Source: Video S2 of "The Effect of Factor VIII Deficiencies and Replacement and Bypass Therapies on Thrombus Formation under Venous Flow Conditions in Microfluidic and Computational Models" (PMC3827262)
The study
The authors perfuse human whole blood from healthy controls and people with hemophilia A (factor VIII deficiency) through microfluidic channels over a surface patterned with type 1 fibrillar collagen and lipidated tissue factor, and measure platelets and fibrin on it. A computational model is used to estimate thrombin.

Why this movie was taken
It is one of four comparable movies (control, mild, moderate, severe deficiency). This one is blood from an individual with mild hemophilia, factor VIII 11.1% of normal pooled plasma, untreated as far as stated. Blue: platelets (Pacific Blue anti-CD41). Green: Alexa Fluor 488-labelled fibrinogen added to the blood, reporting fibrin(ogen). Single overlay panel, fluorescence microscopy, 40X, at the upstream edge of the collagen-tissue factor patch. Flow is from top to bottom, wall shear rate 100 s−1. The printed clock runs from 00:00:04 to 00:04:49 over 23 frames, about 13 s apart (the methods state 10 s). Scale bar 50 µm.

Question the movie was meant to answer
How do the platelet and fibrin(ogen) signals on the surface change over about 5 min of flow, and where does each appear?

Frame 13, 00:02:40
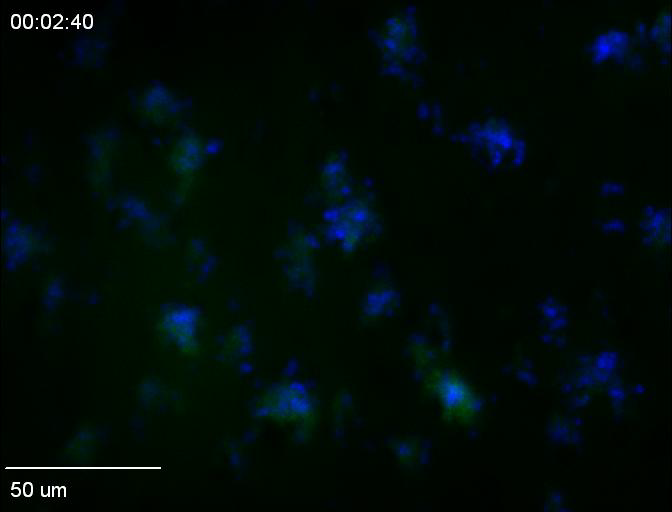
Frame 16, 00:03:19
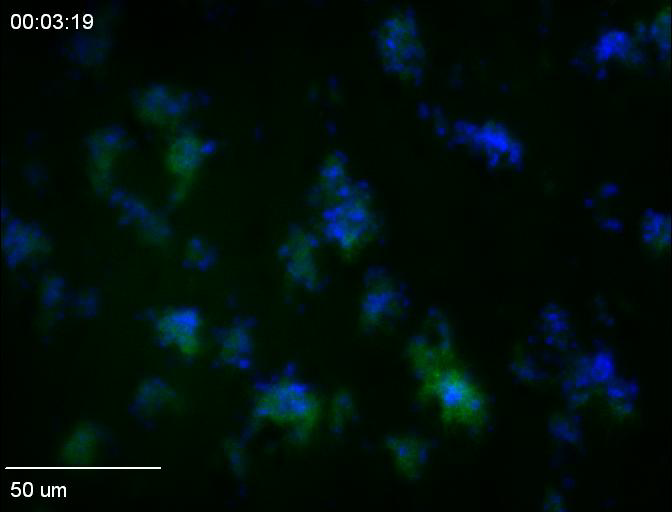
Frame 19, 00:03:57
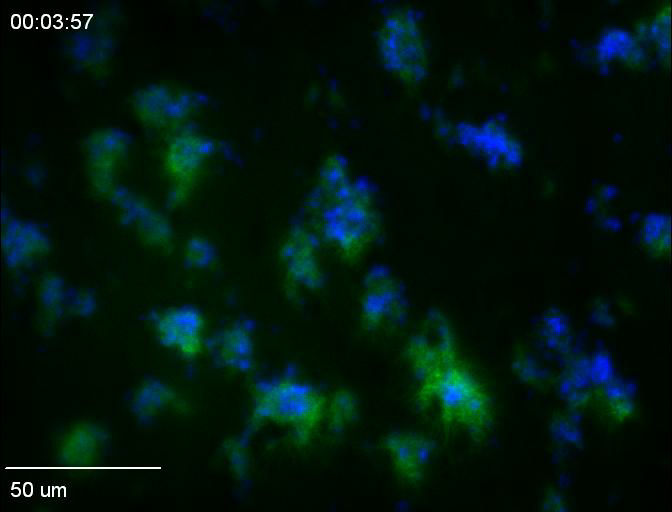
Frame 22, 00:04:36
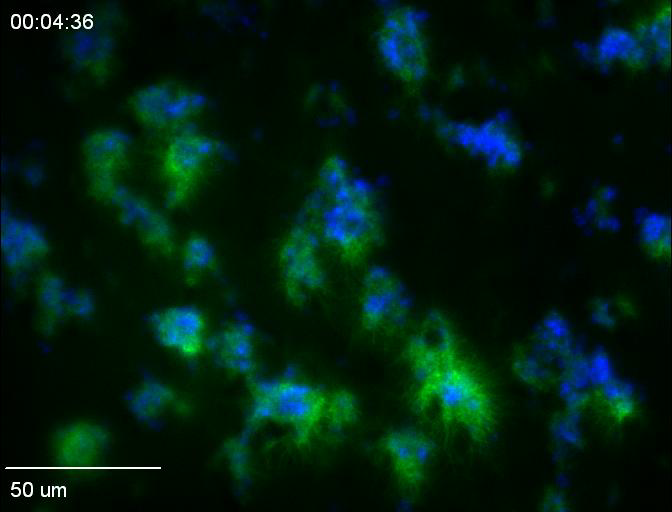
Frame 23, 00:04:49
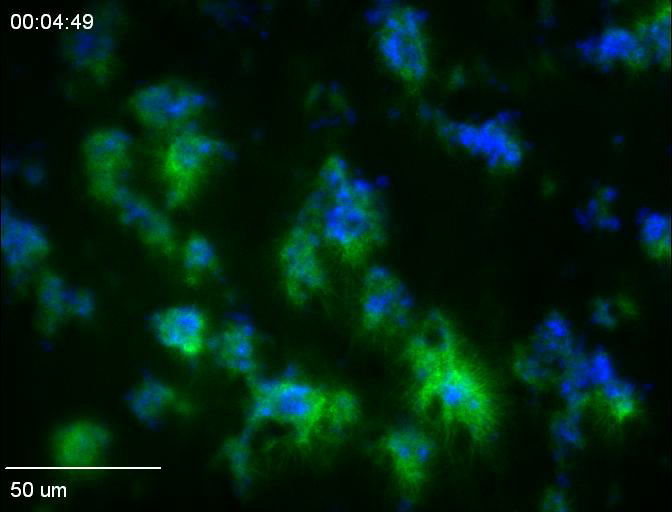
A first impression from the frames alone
Similarly CD41-bright aggregates support very different amounts of fibrin. Seen: the elongated cluster is CD41-dense from about 134 s, yet at 289 s it carries only about a quarter of the compact core's fibrinogen signal and lacks an obvious radiating fringe. Both sites hold platelets by 82 s, so start time alone is a poor explanation. Inference: local tissue factor, the fraction of procoagulant platelets, or washout could set where limited tenase succeeds. With 11.1% factor VIII, thrombin may be close to a threshold at which small local differences become large fibrin differences. αIIbβ3-bound fibrinogen could make up much of the weaker coat.

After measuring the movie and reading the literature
Equally bright platelet clumps collect unequal fibrin
In one mild-hemophilia blood sample, a platelet clump as bright as another gathered only about 30% as much fibrin(ogen), but normal blood shows a similar spread between clumps at the same overall signal, so low factor VIII is not shown to be the cause.

What could not be tested comes first: tissue factor, procoagulant platelets and aggregate height were not measured, and there is one field per factor VIII level. Any mechanism here is inference.

The observation holds. At 4:49 the elongated upstream cluster is as CD41-bright as the compact core but carries about 30% of its fibrinogen signal (47.9 against 161; 0.26-0.32 across masks). The gap remains at matched CD41 intensity, with equal early background, no drift and no green saturation. The elongated cluster's fringe is short and faint. The pair is a picked extreme: 11 of 110 CD41-matched pairs differ 3-fold or more, 6 of 100 without the brightest aggregate.

The reader discounted start time because both sites held platelets by 82 s. The core was in fact seeded at 4-17 s and the elongated site at 56-69 s. Early seeding does predict when signal first appears, in 24 mild aggregates (rho 0.70) and 43 control ones (0.51). It does not predict the final amount in mild blood (rho -0.25, p=0.25), though it does in control (-0.50). For this pair a check reversed my first view: a scale factor fits better than a long delay (RMS 3.1 against 8.7), and the best fit is a 26 s delay with a 0.30 scale. Age thus explains onset, not amplitude. A scale factor could also be optical, although the equal background and matched CD41 argue against that.

The factor VIII threshold idea is not supported. At matched mean signal, mild and control spreads do not differ (CV difference 0.01, -0.22 to 0.22), and 3-fold pairs are 1 of 102 in mild and 12 of 186 in control. At the end mild is wider (11 of 110 against 5 of 393), but at half the signal; after local background subtraction the CVs are 0.47 and 0.48. The pair's gap narrows after 160 s, when intrinsic tenase should begin to matter in the authors' model; that model runs later than this movie, so timing is weak evidence. Moderate blood is patchier but clipped.

The likeliest account is early seeding for onset and local thrombin supply for rate. Some of the weak coat may be integrin-bound fibrinogen.

The paper prints this field as Fig. 1B and similar contrast in Fig. 1C without comment, and quantifies whole fields only. Focal factor Xa on procoagulant platelets is known (PMC2861630). What is left is a per-aggregate count: a new case of a known kind, of modest interest.

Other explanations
(1) Factor VIII threshold amplifying small differences (first reader), ~0.1. For: moderate blood very patchy (CV 1.22; Fig. 1C); raw end spread wider in mild. Against: no excess at matched signal; the pair's gap is greatest at 160 s and narrows after, when the paper's model says intrinsic tenase begins (>200 s). Caveat: model timing does not fit this movie. Fig. 4 gives almost no thrombin before ~250 s, while 12 of 24 aggregates pass 20 units before 200 s. The timing argument is therefore weak.
(2) Illumination, focus or height, ~0.12. For: green correlates with early background across the field (rho 0.50 mild, 0.60 control); a scale factor fits. Against for this pair: equal background and matched CD41. Height not testable.
(3) Aggregate age alone, ~0.08. For: 40-60 s head start; onset correlation. Against: amplitude, not lag, is the main difference; early-seeded centre (G 65) and right-edge (43) aggregates end low.
(4) Procoagulant, CD41-poor zone at the compact site versus aggregatory CD41-dense cluster: a version of my reading; the core's surround is fibrin-rich and CD41-poor, but no marker.
(5) Downstream build-up of thrombin, ~0.1. For: y versus G/CD41 rho 0.48, p=0.018. Against: right-lower aggregate at similar y has G 47; control rho 0.11, p=0.50.
(6) Integrin-bound fibrinogen as much of the weak coat, ~0.1 as main cause. For: coat follows CD41 outline; the paper infers this for severe blood. Against: it keeps accelerating to the end.

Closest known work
PMC2861630, opened in passages, is the nearest: at venous shear factor Xa was punctate on PS-exposing platelets around aggregates, while thrombin and fibrin(ogen) spread over the thrombus. Same: focal sites of thrombin production. Differs: no fibrin per aggregate, no factor VIII levels.
PMC7062866, opened in passages: review of aggregatory and PS-exposing platelet microdomains, the latter accelerating fibrin. Differs: no hemophilia comparison. It cites Munnix 2007 (PMC2376762), not openable.
PMC7368055 and PMC8745329, opened in passages: collagen/tissue factor flow assays; no spread between aggregates in the passages read. PMC2823678: abstract opening only, flow threshold in a model.
Left as new: only the per-aggregate count of fibrin(ogen) at matched CD41 in these public movies.

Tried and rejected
A ~117 s lag as the main difference: rejected; scaling fits better (RMS 3.1 against 8.7). Illumination as sole cause for this pair: equal early background. Dividing by the early-background map over-corrects (rho flips +0.50 to -0.47). Drift and green saturation. Area and CD41 intensity as predictors in mild: rho with G 0.14 and 0.20, n.s.. Wider mild spread at matched signal: not found. Severe movie: G only a few units, uninformative; moderate: black-clipped.

